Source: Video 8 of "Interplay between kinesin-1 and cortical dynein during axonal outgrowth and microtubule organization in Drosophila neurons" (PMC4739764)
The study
The authors use live imaging of cultured Drosophila neurons and S2 cells to ask how motor proteins affect the orientation of microtubules in cell processes.

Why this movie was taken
It compares a control (untreated) S2 cell with one treated with double-stranded RNA against dynein heavy chain (DHC RNAi). S2 cells were plated in 0.5 µM Latrunculin B, which makes them grow thin processes; for knockdown, dsRNA was given on days 1 and 3 and cells were analysed on day 5. The cells express EB1-GFP (shown in white), which marks growing microtubule plus-ends as moving spots (comets). Spinning-disk imaging, 100x lens; per the methods, EB1 frames were taken every 2 s for 1 min. Scale bar 10 µm. The file opens with a title card; the clips seem to play one after another, probably control first, but this is not certain. Arrows added by the authors mark comet direction: magenta/purple for plus-end-in (toward the cell body), green for plus-end-out (toward the process tip). No clock is printed.

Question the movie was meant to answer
In which direction do EB1-GFP comets travel in the processes of S2 cells, with and without DHC knockdown?

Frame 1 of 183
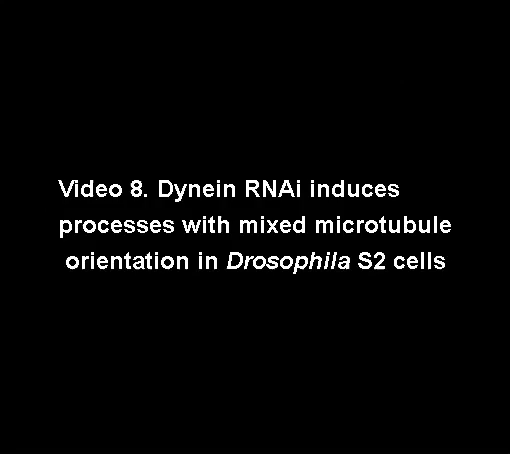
The system is the microtubule array inside thin processes of Drosophila S2 cells. Latrunculin B limits actin assembly and so weakens the cortex, probably letting microtubules push the membrane out into processes. Each microtubule has a fast-growing plus-end and a minus-end. EB1-GFP binds the newly added, GTP-tubulin-rich lattice at growing plus-ends and leaves as that lattice matures, so a comet's travel reports the polarity of the microtubule it caps. It shows polymer growth, not a motor carrying cargo.

In Drosophila neurons, kinesin-1 slides microtubules against one another and can drive them outward with minus-ends leading. Dynein anchored at the actin cortex is thought to walk toward minus-ends, pushing correctly oriented microtubules outward and returning minus-end-out ones to the cell body, which leaves mature axons mostly plus-end-out. Depleting dynein heavy chain, the motor subunit, tests whether S2 processes need this sorting too. If they do, control comets should run mainly toward the tip, while knockdown cells should add comets running toward the cell body.

No cell is visible yet, so its state cannot be judged. The title card states the authors' conclusion, that dynein RNAi gives mixed orientation, which the comets still have to show.

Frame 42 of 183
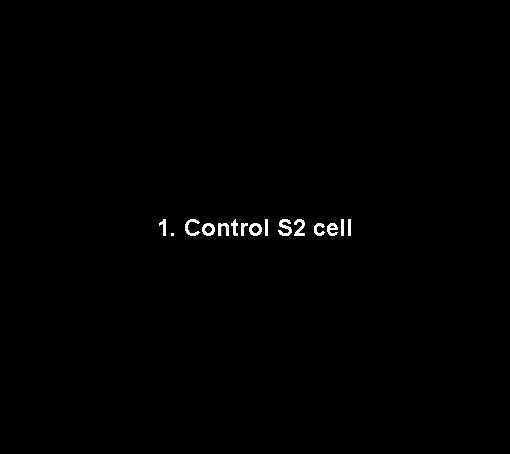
No cell has appeared yet, so nothing new can be said about how the microtubules behave. The cards do settle the order: the control S2 cell comes first and the DHC RNAi cell second, both reporting growing plus-ends through EB1-GFP.

The control cell still has its dynein, so it sets the baseline polarity against which the knockdown must be read. If dynein sorts microtubules in S2 processes as proposed for axons, nearly all comets within this cell's processes should run toward the tip. A substantial share running toward the cell body would mean that mixed polarity does not require dynein loss. Comets in the cell body are less informative, because microtubules there can point many ways without a process axis to define in and out.

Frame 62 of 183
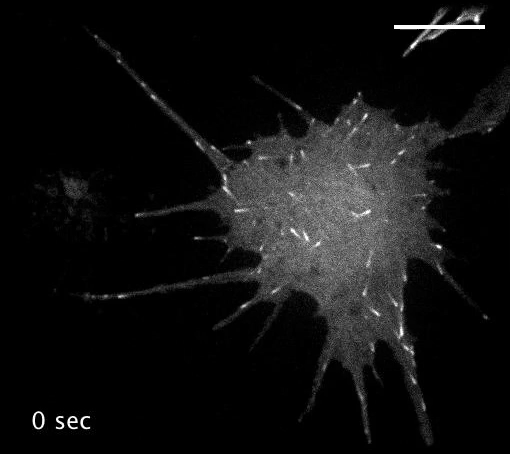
The control S2 cell is assembling microtubules throughout its body and processes. EB1-GFP marks many separate growing plus-ends as short streaks, over a haze that is probably unbound EB1-GFP in the cytosol. Thin processes radiate from the body, the longest about 20 µm, and several comets are spaced along it, so plus-ends are growing within the shaft as well as at its tip. Either several staggered microtubules fill this process or new ones keep entering from the body.

The clock reads 0 s, so no travel can be measured yet. Comet shape gives a hint, because EB1 is densest near the growing end and thins over the older lattice behind. Many streaks in the body and at process bases have their brighter end toward the periphery, which suggests outward growth. Comets in the thin shafts are too compact to read this way, so whether dynein-containing processes are uniformly plus-end-out depends on their movement.

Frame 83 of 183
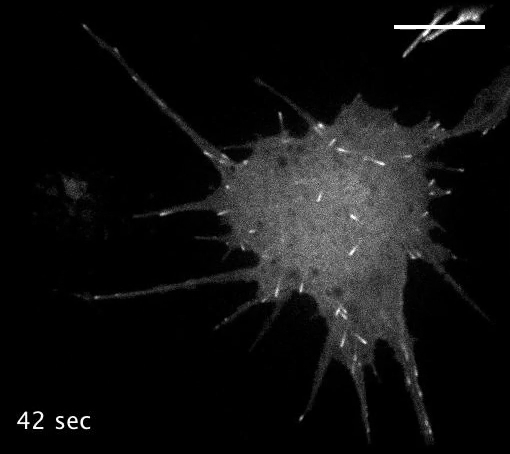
The control cell's microtubules keep growing and turning over while its shape hardly changes. EB1-GFP comets in the body advance at roughly 0.2–0.25 µm/s; some run toward the margin and others enter the base of the longest process. Plus-ends from the body can therefore supply that process, although shaft microtubules may contribute too.

Within the processes the comets I can follow all run toward the tips: two in the outer half of the longest process, one after another in the broad process at the opposite pole, and others in shorter ones. This supports plus-end-out polarity in cells that have dynein, as the streak shapes suggested. They grow somewhat more slowly than in the body, typically near 0.15 µm/s. Dim or brief comets could still hide an inward minority.

Near the tip of the longest process the leading comet slows from about 0.16 to 0.08 µm/s and persists there as a bright end, while the process stays about the same length over 42 s. The plus-end is probably growing against the membrane at the tip, or in a narrowing space with less free tubulin, without extending it. Ends that switch to shrinkage lose EB1 and would go unseen.

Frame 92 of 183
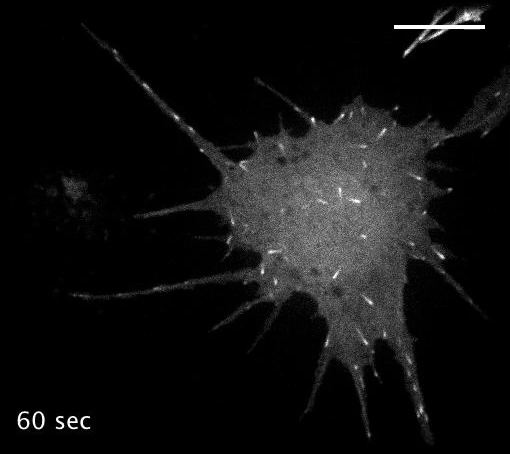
The control cell completes its minute with outward microtubule growth in every process where I can follow comets, as expected if most microtubules there are plus-end-out. In the longest process some EB1-GFP comets enter from the base and others advance further out, and comets also move outward in the long process on the same side and in the lower ones.

There is one clear exception. At about 50 s a new signal appears roughly 9 µm out along the longest process and splits into two comets: one runs toward the tip at about 0.3 µm/s, the other toward the body at about 0.2 µm/s. Oppositely oriented plus-ends therefore coexist in a shaft that still has dynein. Nucleation beside an existing microtubule, or rescue of two antiparallel ones, would give such a pair; two ends coming into focus together is less likely but possible.

Polarity in the body is less uniform: near its centre, comets appear at about 52 and 54 s beside one already passing, and all three separate in different directions. In other work, interphase S2 cells nucleate microtubules without active centrosomes.

So the processes are more ordered than the body, consistent with dynein sorting. Simple entry of plus-ends from the body could produce the same bias, so the knockdown is the real test.

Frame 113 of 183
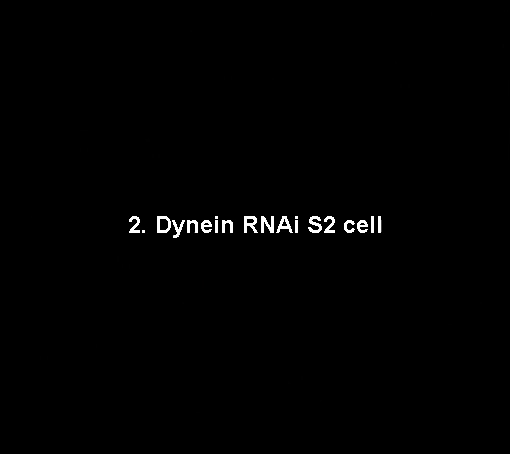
The control cell's processes hold mostly plus-end-out microtubules, but not exclusively. The authors' arrows mark 12 EB1-GFP comets heading toward tips, spread over several processes, and one heading toward the body in the inner half of the longest process. That one matches the comet that arose mid-shaft near the end of the minute beside a partner running outward, so its direction is supported by the motion as well as by the arrow.

The exception matters because dynein sorting need not be absolute. An inward comet born together with an outward one suggests that new plus-ends can start inside a shaft in either direction, perhaps by local nucleation; that microtubule could also have been slid in minus-end-first by kinesin-1, not yet returned by dynein, and just rescued.

The test therefore becomes one of proportion. The DHC RNAi cell comes next, and if dynein normally clears misoriented microtubules, inward comets should be frequent and reach deep into its shafts. If outward growth from the body alone sets polarity, the bias should largely survive. No knockdown cell is visible yet.

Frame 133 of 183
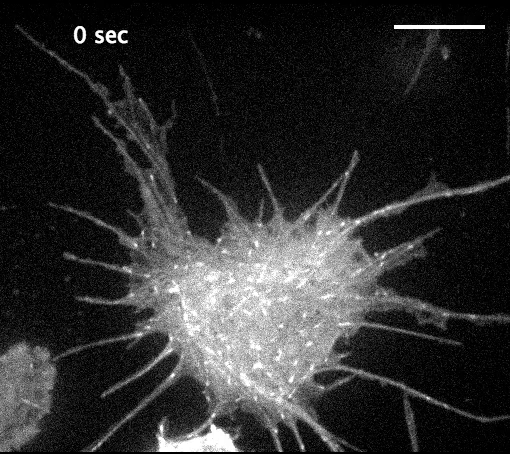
The dynein-depleted cell still builds a dense microtubule array and extends many processes, so losing most of its dynein has not blocked either in this cell. EB1-GFP marks numerous growing plus-ends scattered through the body with no single focus, and more lie at process bases and along several shafts. About 20 processes radiate outward. The branched one spans nearly 30 µm, and others leave the field, so they are at least as long as the control's longest, though one cell per condition cannot show a difference in length. This fits kinesin-1 sliding or polymer growth driving extension without dynein; the depth of knockdown is not visible.

The clock reads 0 s and the shaft comets are mostly compact spots, so their polarity cannot yet be read. The test is whether they now run inward deep in the shafts. Processes meeting the neighbouring cells are weaker evidence, because if one belongs to the neighbour, in and out are reversed.

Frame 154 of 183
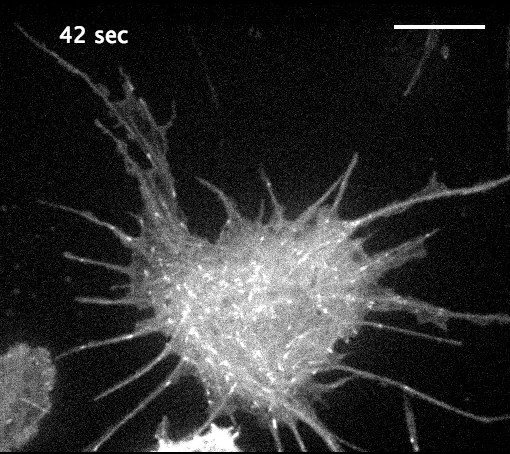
The dynein-depleted cell's processes contain many microtubules growing toward the body, the reverse of the control bias. The clearest EB1-GFP comet is in a long thin process that leaves the field near the bright neighbouring cell: from about 8 s it runs inward along the shaft for roughly 8 µm at 0.2–0.25 µm/s. A second travels inward about 4–5 µm far out along another long thin shaft, and others run inward in the broad branched process, two along its outer part. These comets lie well beyond the process bases.

Outward growth persists: a comet in the branched process advances about 3 µm toward its tip between 2 and 34 s, and one does so in a shorter process on the opposite side. So antiparallel microtubules share one shaft, as expected if dynein normally removes those with minus-ends out. Comet speeds are like those in the control's processes, so plus-end assembly itself is not obviously impaired; orientation is what differs.

Most processes hold their length, but two thin ones are restless. One stretches about 1.2 µm and returns between 26 and 40 s, and the one beside the branched process gains about 1.3 µm from 30 to 42 s. Microtubule growth or sliding could push out their membrane; these faint tips might also be moving in and out of focus.

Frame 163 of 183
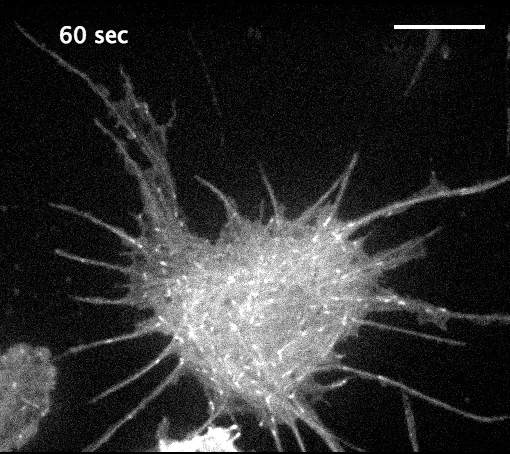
The dynein-depleted cell ends its minute with mixed polarity on view in several processes. In one short process, EB1-GFP marks a plus-end that appears near the tip and runs about 5 µm to the base at roughly 0.2 µm/s. The neighbouring forked process carries another inward in the same seconds, a thin straight process on another side brings one down to its base, and the comet in the long thin shaft continues toward the body. In the process with small side protrusions, comets advance outward from the base while others further out move inward, so plus-ends grow toward each other within one shaft.

The inward runs start near tips as well as mid-shaft, so the minus-ends of these microtubules probably lie toward the tip. That is the state expected if kinesin-1 drives microtubules out minus-end-first and too little dynein remains to bring them back. Local nucleation in a shaft could give the same picture, and EB1-GFP does not show sliding.

Process tips move independently. The thin process beside the branched one, which had just extended, loses about 1.3 µm between 42 and 46 s, though its faint tip may have left focus, while the next one, still until now, gains about 1 µm from 44 s onward. Such changes probably reflect local balances of microtubule pushing, membrane tension and adhesion; they do not report polarity.

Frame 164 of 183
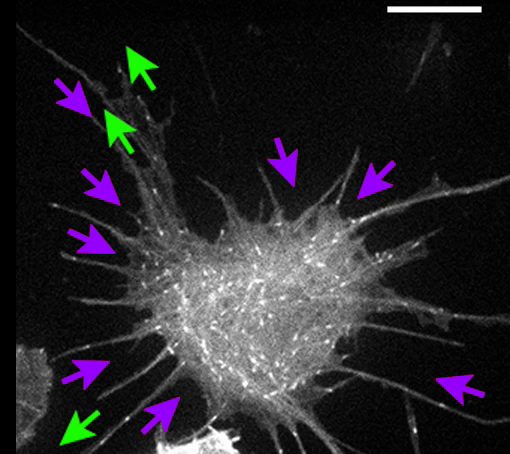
The dynein-depleted cell's processes hold microtubules of both orientations, with inward-growing plus-ends in the majority among those marked. The authors' arrows mark eight EB1-GFP comets heading toward the body and three toward tips, against one and twelve in the control. Both directions are marked along the broad branched process, and one inward arrow lies about 10 µm out along a long thin shaft, so these are not only microtubules near process bases. The arrows agree with the motion, in which inward runs also outnumber outward ones.

That weakens the idea that plus-ends growing out from the body set the bias by themselves, since such growth should survive dynein loss. Most likely, kinesin-1 keeps pushing microtubules out with minus-ends leading, and too little cortical dynein remains to return them. Another route is possible: in fly axons, dynein heavy chain RNAi lowers the plus-end-out fraction and also shortens plus-end-out growth near the tip [PMC9550224], so lost growth support could add to lost sorting. Local nucleation or bent-back microtubules could contribute.

The arrows mark selected comets in one cell per condition and do not measure a frequency. This unclocked still shows no new movement.

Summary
S2 processes are filled with dynamic microtubules, and EB1-GFP reports their polarity because it binds only growing plus-ends. In the control minute (0–60 s, frames 62–92), plus-ends grew at roughly 0.2–0.25 µm/s in the body and near 0.15 µm/s in the processes, entered process bases and ran toward the tips. The longest process kept its length. One exception arose about 9 µm along it at 50 s, where a pair of comets appeared and separated, one outward and one inward. The body was less ordered, with three comets separating near its centre from 52–54 s.

In the dynein-depleted minute (frames 133–163), the cell kept many processes and active plus-end growth at similar speed, but many comets ran toward the body, some for 5–8 µm along a shaft, while others in the same processes ran outward. Thin processes changed length by about 1 µm, some only briefly.

The proposed mechanism is that kinesin-1 pushes microtubules outward, some with minus-ends leading, and cortical dynein returns those to the body. Without enough dynein they stay in the process. In fly axons, dynein heavy chain RNAi also lowers the plus-end-out fraction, and it reduces plus-end-out growth near the tip [PMC9550224], so sorting may not be dynein's only role. The movie shows growth polarity; sliding, both motors and the depth of knockdown are unseen.

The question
In the control cell, EB1-GFP comets travel almost only toward process tips: over 20 outward runs can be followed and one inward, and the marked still (frames 93–112) gives 12 outward and one inward. After DHC knockdown they travel both ways, mostly inward: about 20 inward runs can be followed against a few outward, and frame 164 marks eight inward and three outward. Both directions occur within single processes.

The movie answers the question for these two cells, because the motion and the arrows agree. One cell per condition, with dim or crowded comets left out, shows the contrast without measuring its frequency.

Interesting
1. The knockdown cell's body looks more crowded with comets than the control's, yet in the processes comets have the same length (about 0.6 µm) and similar speed (about 0.14 against 0.15 µm/s). Dynein loss therefore seems to change orientation without slowing growth; more nucleation in the body remains possible. Confidence is moderate for the processes and low for the body, where haze and cell thickness differ. Test by tracking comet number, speed and length in many expression-matched cells, with dynein rescue.

2. In the control, a pair of comets arose mid-shaft at about 50 s and separated in opposite directions, and two more appeared beside a third near mid-body at 52–54 s. These could be local nucleation or rescue sites, so inward plus-ends may start inside a process and need not be slid in. Confidence is low to moderate, because ends may have entered focus. Test with labelled tubulin and γ-tubulin or augmin in three dimensions, and by depleting either.

3. Knockdown process tips changed length independently: one extended about 1.3 µm and withdrew within 20 s while its neighbour later gained 1 µm. In the control, a comet reached the longest process's tip and slowed without extending it. Plus-end growth alone may not set extension; sliding, adhesion or membrane tension may. I am fairly sure of the steady gain, less of the brief extensions, whose faint tips may have changed focus. Test with a membrane marker and photoconverted tubulin, with and without kinesin-1.

